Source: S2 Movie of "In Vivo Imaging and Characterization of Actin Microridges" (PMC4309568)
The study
The authors image actin microridges, the F-actin-containing ridges that form labyrinth-like patterns on the surface of superficial epithelial cells, in living zebrafish larvae. They examine which proteins the ridges contain, how they behave over time, and what regulates them.

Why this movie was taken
It is part of the basic description of microridges in intact, untreated animals. A larva at 2.5 days post fertilization transiently expresses GFP-UtrCH (the actin-binding domain of utrophin fused to GFP) in epithelial cells from the krt4 promoter. The probe labels F-actin, described as the more stable F-actin, and is shown as white on black in a single panel. For time-lapse imaging, larvae were anaesthetised and held in agarose under a spinning disk confocal microscope; the matching figure uses maximum intensity projections. There are 8 frames, one every 15 min, from 0 to 105 min (clock printed in the frames). No scale bar is visible in the frames supplied; the body region is not stated.

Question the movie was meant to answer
How does the microridge pattern on an epithelial cell in a living larva compare from one time point to the next, over nearly two hours?

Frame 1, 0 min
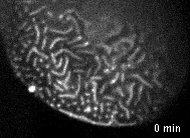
This is the apical surface of a superficial epithelial cell in the larval skin, where F-actin fills microridges, low wall-like folds of membrane that form a labyrinth facing the water. GFP-UtrCH binds the actin, probably favouring its more stable filaments, so signal reports where F-actin is concentrated, not the membrane itself. In other work, zebrafish microridges are about 0.3 µm tall, contain actin networks that need Arp2/3 rather than tight parallel bundles, and help retain the surface glycan layer (PMC6704121). During development, they arise from short actin pegs that merge into longer ridges (PMC7535935). The experiment asks whether an untreated cell keeps its pattern or rebuilds it over nearly two hours.

At the start the cell already carries a partly elaborated pattern: separate ridges, many curved or sharply bent and some running roughly parallel, are spaced by actin-poor surface. Toward the labelled margin, ridges give way to short segments and dots, which could be peg-like protrusions or ridge fragments; one frame cannot say which. A continuous actin line follows part of that margin, probably the junctional cortex, with one intense F-actin focus farther along the edge. The dark area beyond probably lacks the probe because expression is mosaic. Ridges look blurred in the upper and far regions, probably from focus or surface curvature, so absence there is not reliable.

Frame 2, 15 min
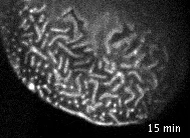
The cell is remodelling its microridges piecemeal within 15 min, keeping the general layout while changing how individual ridges connect. Some ridges remain recognisable: the hooked ridge in the middle of the labelled area and the angled pair of arms nearer the margin are still there, slightly reshaped. Elsewhere, a U-shaped ridge has lost its base, leaving two parallel arms, while two neighbouring short rods have given way to one long, sharply bent ridge covering the sites of both. This suggests that ridges break and join or lengthen, although the interval hides the steps. Local actin assembly and disassembly probably drive this; in other work, cortical myosin also promotes ridge splitting and fusion (PMC10238495).

Near the margin, dots and short segments have rearranged too much to match individually, so peg merging cannot be confirmed. The cell's border persists, and its notch has smoothed. The clearer ridges on the far side may only reflect better focus, since contrast rose there but not near the margin, so they are weak evidence of new assembly.

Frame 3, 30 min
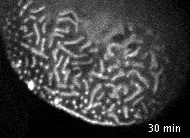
The cell keeps exchanging connections between microridges, and both joining and separation now appear in the same 15 min. Near the labelled margin, an L-shaped pair of arms has come apart: the arm along the margin remains, while the other is shorter and separated by an actin-poor gap. Nearby, a hooked ridge has lost its bend and become a straighter, slanted rod that meets a short segment at its base. Deeper in the cell, a short rod now reaches a neighbouring ridge, forming a T-like junction, and two parallel rods appear linked to segments below them.

Ridge material is therefore probably being reconnected by local actin turnover and cortical forces, rather than the whole pattern being rebuilt. Several longer ridges farther from the margin keep their position and orientation, so stability varies from ridge to ridge. The dotted zone persists beside the border, but individual dots still cannot be tracked, so it remains unclear whether they feed ridge growth.

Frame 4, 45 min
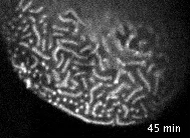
The cell is undoing connections it made only minutes ago, so microridge junctions here can be short-lived. The rod that had reached its neighbour to form a T-junction is now separate from it and extends farther the other way, ending in a small fork. The two parallel rods have lost their links to the segments below, and the slanted rod near the margin has regained a bend and shed its basal segment. Joining continues too: deeper in the cell, a short arm and the long ridge beside it now form one continuous hook.

Local actin disassembly and regrowth at ridge ends, perhaps with cortical tension, would explain this, but the probe cannot separate those causes. The long ridge parallel to the margin persists with only a slight bend, so turnover remains uneven. Among the marginal dots, a curved segment now stands where dots and short pieces lay, compatible with pegs merging but not traceable. On the far side, straighter rods stand where a looped ridge lay; overall sharpness there has barely changed, so this is probably remodelling too, although that region is still blurred.

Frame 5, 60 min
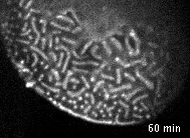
The cell is now breaking up some of its longer microridges, most clearly near the labelled margin, so remodelling can shorten ridges as well as reconnect them. A long bent ridge has apparently split near its elbow into a curved upper piece and a short lower one. Closer to the border, the curved segment seen at 45 min has given way to dots and short pieces. If that segment did form from pegs, the merger was not lasting; the dots here may therefore include ridge remnants as well as ridge precursors.

Deeper in the cell, the long hooked ridge no longer exists as a continuous structure, and separate rods occupy its area. Assembly probably continues alongside this: two parallel ridges nearby are more distinct, and a closed loop has appeared on the far side, though focus may contribute to both. Local actin turnover, perhaps with cortical tension, could produce this mix. A V-shaped ridge and several rods beyond it persist, so the cell is still not replacing its whole pattern at once.

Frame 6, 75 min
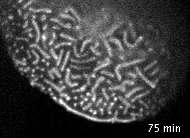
The cell is now making its clearest partner swaps, with ridge segments leaving one neighbour and joining another within 15 min. The V-shaped ridge has lost its short arm, and its long arm now bends into the formerly separate rod beneath it. Nearer the margin, a rod in a ring-like group has gained a foot where the end of the adjacent arc lay, while the rest of the arc now appears to continue into the ridge on its other side. Breakage plus rejoining would explain both, but local disassembly and new growth could give the same result.

The far-side loop has opened into a U, and toward the upper margin a hooked ridge has given way to dots, supporting the idea that some dots are ridge remnants. Two closely paired rods deeper in the cell barely change, so remodelling remains local. The intense F-actin focus on the border, strong in every frame until now, has nearly disappeared while the actin line along the rest of the margin keeps its brightness. Local cortical disassembly could do this, but the cell also shifted more in this interval than in any other, so the focus may have left the imaged depth.

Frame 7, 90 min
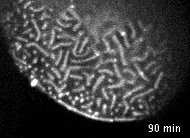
The cell is still trading microridge partners, and the same ridge can let go at one end while joining at the other. Near the margin, an L-shaped ridge has lost its foot, and its upper end now meets the neighbouring transverse ridge. Deeper in, the V-shaped ridge has lost its long arm, while its short arm appears to run into a rod below as a new hook. The far-side U has also broken up into separate pieces, and beside it one long, nearly straight ridge now stands where a much shorter arched one was. Local actin disassembly with regrowth, or breakage and rejoining, fits each case.

Close to the border, a straight rod now spans the site of a dot and a short segment. This is the better hint so far that peg-like structures join into ridges, though the merger itself was not caught. Other dots remain, and the paired rods persist. The strong F-actin focus at the cell edge is back close to where it stood before it faded, as bright as in the earlier frames. It therefore probably marks a recurring or lasting cortical site rather than a new accumulation, and its absence at 75 min was brief.

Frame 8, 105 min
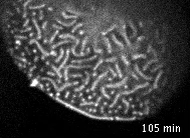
The cell is still rearranging microridges at the end of the movie, at about the pace of the two intervals before. The interior pattern matches the previous frame as well as it did then (correlation 0.57 each time) and somewhat better than early in the movie (0.37–0.51), so remodelling may have slowed a little but has not stopped. An arched ridge in the middle of the labelled area has split into a slanted rod and a fainter transverse piece. Nearby, a hook has separated into two ridges, and deeper in the cell a long ridge now has a gap. Joining continues too: a ridge toward the margin has dropped its short tail and now meets a differently angled rod, while another has lengthened toward a neighbour that has shortened. Local actin turnover with breakage and rejoining remains the likeliest explanation.

Beside the border, an angled segment occupies the place of shorter pieces, compatible with merging, while many dots remain. The gently curved transverse ridge and the kinked ridge deeper in the cell persist, as does the F-actin focus at the edge. Over 105 min, this untreated cell therefore keeps its labyrinth-like organisation while individual ridges repeatedly change length and partners; the driving forces and function remain untested here.

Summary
The superficial skin cell holds F-actin in microridges on its apical surface, and GFP-UtrCH reports where that actin is concentrated. At 0 min, separate, often bent ridges fill the interior, while dots and short segments lie beside an actin-lined border. By 15–30 min, ridges had lost bends, separated and gained new contacts; a T-junction present at 30 min was gone at 45 min. At 60 min, longer ridges had broken up and a loop stood on the far side; by 75 min, it had opened into a U and a V-shaped ridge had exchanged arms. Splitting and joining continued through 90 and 105 min, perhaps slightly slower than at the start. Some ridges stayed recognisable much longer, so stability varies within one cell. Local actin turnover, probably with cortical contraction, could drive this; in other work, Arp2/3-dependent actin networks build and maintain ridges (PMC6704121), and myosin minifilaments promote their fusion and splitting (PMC10238495). Neither was tested here.

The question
From one time point to the next, the cell keeps a labyrinth-like arrangement of ridges but changes their lengths, shapes and connections. Many ridges can be matched across 15 min; over 105 min, most of the detailed pattern differs, although a few ridges remain recognisable. Pattern correlation averages 0.54 across 15 min, 0.36 across 30 min and about 0.2 from 75 min on. The interior changed most between 15 and 30 min. The 60 and 75 min frames show the process best, with loop opening and partner exchange beside persistent paired rods; 0 against 105 min shows the cumulative change. The movie answers clearly that this cell's pattern is dynamic. It answers only partly how: 15 min intervals hide the steps, focus limits the far side, and one cell gives no rate for the tissue. The study's 1 min movie of another cell shows links between ridges forming and vanishing within minutes, so many events here were probably missed.

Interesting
1. Dots and short segments stay concentrated beside the border throughout (roughly 40–70% of actin structures there are short, against 25–30% in the interior), while longer ridges occupy the interior. The edge may favour pegs or limit their fusion. I am fairly confident of the zone, but not of its cause. Faster imaging with a membrane marker, before and after myosin inhibition, would test peg merging and fragmentation.

2. A long, gently curved ridge toward the upper margin appears to persist from 0 to 105 min, and two closely paired rods deeper in the cell are recognisable from 15 min, while neighbours swap partners. Some ridges may be stabilised by crosslinkers or keratin; keratin filaments do stabilise ridges in other work (PMC7535935). Confidence is moderate, because replacement in place would look similar. It is plausible: in the study's own photoconversion movie, converted actin spread from its zone to the rest of a cell within about 5 min while the ridge layout stayed recognisable. Photoconverting single persistent and changing ridges would show whether they differ in turnover.

3. The bright border focus is strong in every frame from 0 to 60 min, nearly gone at 75 min, and strong again at 90 and 105 min near its earlier position, while the border line beside it stays steady. This could be a fluctuating cell vertex or a brief focus change, since the cell shifted most between 60 and 75 min; confidence is low. Imaging junction and myosin markers in full z-stacks would distinguish them.

